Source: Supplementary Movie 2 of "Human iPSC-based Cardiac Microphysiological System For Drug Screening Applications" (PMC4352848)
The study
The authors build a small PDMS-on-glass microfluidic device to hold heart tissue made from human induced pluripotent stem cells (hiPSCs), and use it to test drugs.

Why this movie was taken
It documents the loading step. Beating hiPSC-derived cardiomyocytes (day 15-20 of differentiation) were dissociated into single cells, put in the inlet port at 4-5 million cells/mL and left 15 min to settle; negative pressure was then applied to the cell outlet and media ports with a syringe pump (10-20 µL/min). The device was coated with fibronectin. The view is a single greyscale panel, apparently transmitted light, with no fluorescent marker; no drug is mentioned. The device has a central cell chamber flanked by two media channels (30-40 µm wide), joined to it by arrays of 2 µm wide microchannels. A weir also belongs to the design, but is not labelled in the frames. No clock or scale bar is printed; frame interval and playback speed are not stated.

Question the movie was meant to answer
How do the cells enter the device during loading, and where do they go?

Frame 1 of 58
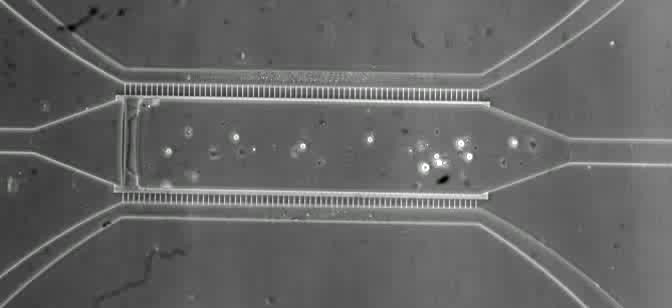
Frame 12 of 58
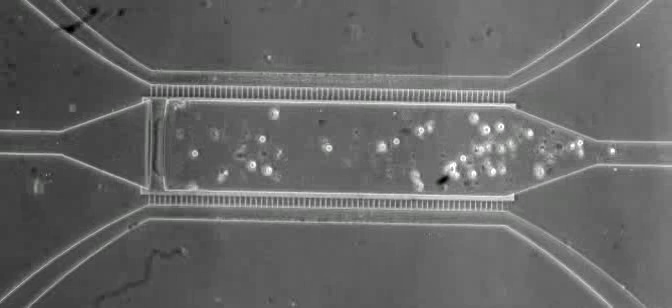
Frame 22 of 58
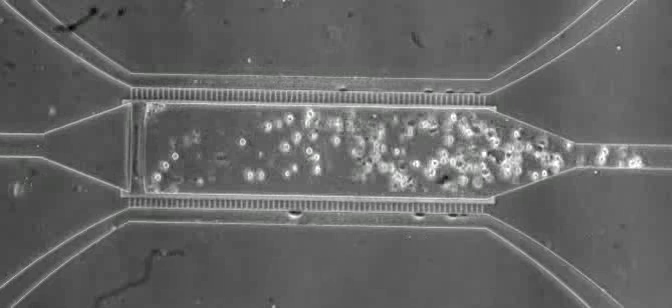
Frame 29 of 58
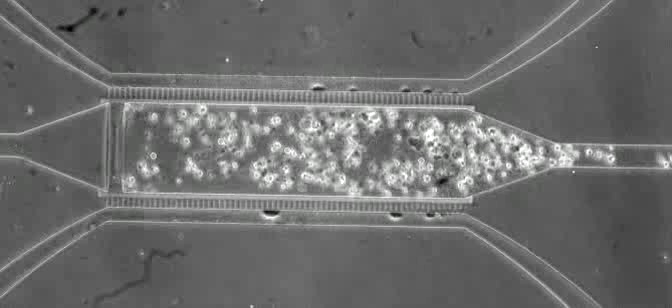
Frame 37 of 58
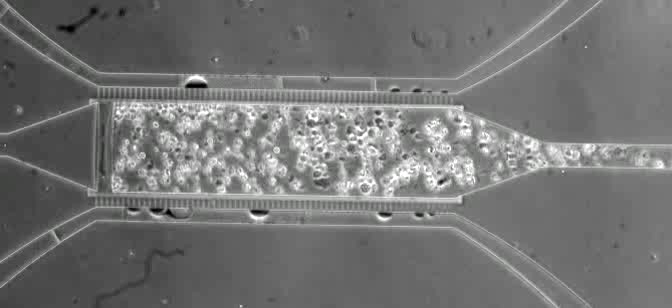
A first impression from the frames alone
The 'bubbles' may be liquid beads pushed through the microchannels into media channels that began gas-filled. The notes called the lens-shaped bodies gas, but the opposite reading explains more. Frames: a speckled texture lies in the media channel before any lens appears (frames 1-20). Late in the movie, speckle of this kind is obvious only in the short segment bounded by sharp menisci (frames 40-58), while the rest of the channel looks smooth. Lenses sit fixed on microchannel mouths, grow, are joined by plug-like segments with straight ends (frames 36-37), and then most vanish (frame 44). Two new low lenses appear at microchannel mouths inside the remaining speckled segment at frame 44. If that segment is gas with condensate, lenses inside it should be liquid coming out of the microchannels. Inference: the cell-free side flow that the notes only inferred would be directly visible, and the channels would be filling with liquid rather than collecting gas. Contrast alone does not prove which phase is which.

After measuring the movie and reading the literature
Side-channel 'bubbles' may be liquid leaking through barriers
In one movie of heart cells being packed into a chip, dark beads on the slit walls of both side channels are more likely drops of medium leaking into air than air bubbles in liquid, but only one of the two channels gives optical evidence for this and no dye test exists.

Untested first: no dye, priming record or second loading exists, and the wall-contrast test favours the claim in only one of two channels.

To pack heart cells into this chip the authors pull on the cell outlet and the media ports. Fluid can therefore leave sideways through 2 um slits too narrow for cells. Are the lens-shaped bodies in the media channels that fluid, or gas?

The bodies are real. The file is about 20 stills, each held for a few frames. None is present up to frame 18. In all, 15 of 15 lie on the slit wall, and 8 of the first 9 in the inlet half. Eleven of 12 with repeated measures get larger; lower x160 does not. In the upper channel two are replaced by a straight-ended segment at frame 36, and a bounded pocket remains to the end, with two new caps inside it from frame 44.

With only two fluids, caps and the fluid beyond the pocket must be one phase (inference). Is it liquid? The chamber outlet, moulded in the same layer, is a liquid reference. Relative to its wall, the upper media-channel wall at x312-395 goes from 0.43 to 0.75 on replacement, while the pocket goes from 0.44 to 0.30. Later, presumably perfused channels in s5 and Fig. 2a are smooth. The gas reading would leave a packed chip with mostly gas-filled media channels. The group's later paper says cell chambers were pre-coated, which suits dry media channels but does not show them.

Several measurements go the other way. Lower-channel walls show no step (0.75 to 0.80 and 0.79 to 0.74), and the lower pocket site begins liquid-like at 0.97. Upper x130-200 and x410-470 show little or none. Texture falls clearly in 2 of 5 replaced upper bands. The speckle pattern is lost at x310-400 before replacement and inside the pocket from frame 44, so speckle is weak evidence. The second reference wall drifts by a fifth. A rounded capsule in the lower channel (frames 36-40) could be a bubble. Pinned gas microbubbles in PDMS are documented. I put liquid beads at 0.68 and gas at 0.25.

What is seen is growing caps, a replaced phase and pockets, in one chip. Which phase is which, and the leak that would cause it, are untested. The physics would be ordinary: a capillary burst valve. I found no report of it during loading of such a chip, in a limited search. Dye in the medium, with channels imaged before suction, would decide.

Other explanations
Rival 1, gas bubbles in liquid-filled media channels (about 0.25). For: suction on gas-permeable PDMS; pinned gas microbubbles are known; the lower channel's walls look liquid-like from the start; rounded capsule at frames 36-40. Against: needs mostly gas-filled media channels at the end; upper wall contrast moves towards the liquid reference, not away.
Rival 2, mixed: upper channel dry, lower wet or partly wet, lenses of different phases (about 0.05). For: the two channels measure differently. Against: lenses look alike in both and 1 lower lens sits in its own bounded pocket.
Rival 3, imaging artefact (about 0.01). Focus explains the uniform loss of slit contrast, and the static zig-zag is dust; neither makes menisci that move with the device.
Rival 4, escaped cells or debris (about 0.01). The bodies are flat caps on one wall, and two are replaced by a straight-ended segment.

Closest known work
Nearest opened: PMC10046219, capillary bursting valves. Same: liquid stops at a sudden widening, bursts through above a threshold, and trapped air can block filling. Differs: designed valves in a sweat patch. Left as new: only the possible unplanned instance at cell-barrier slits during loading, in one chip. PMC4595286 (opened): same group and chip; cell chambers pre-coated, suction at outlet ports; discusses bubble-free connection, not side-channel filling in the passages read. PMC7231304 (opened): gas microbubbles pinned in PDMS crevices; supports the gas rival. PMC10819605 (opened): removal of microbubbles in PDMS chips. PMC13209281 (opened): barrier-microchannel chip primed before seeding; no beads in the passages read. PMC6187746 (not opened, abstract only): liquid plugs in gas.

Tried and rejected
Falling slit contrast (36 > 12) as evidence of filling: rejected, it falls along both barriers at once and before any lens, as focus drift would. Speckle persistence as proof that the pocket is the original phase: weakened, because the pattern correlation in the pocket is lost from frame 44 and lost at x310-400 before replacement; the late pocket texture also includes two new lenses. First registered strips missed the channels, redone in a check. First lower-taper line missed the wall, replaced by a searched line. Wall bands were chosen after seeing the segments, so the test was not blind. Contact angle, growth rate and brightness alone: not decisive. Dark-core areas in shaded left regions merge with background and were not used.

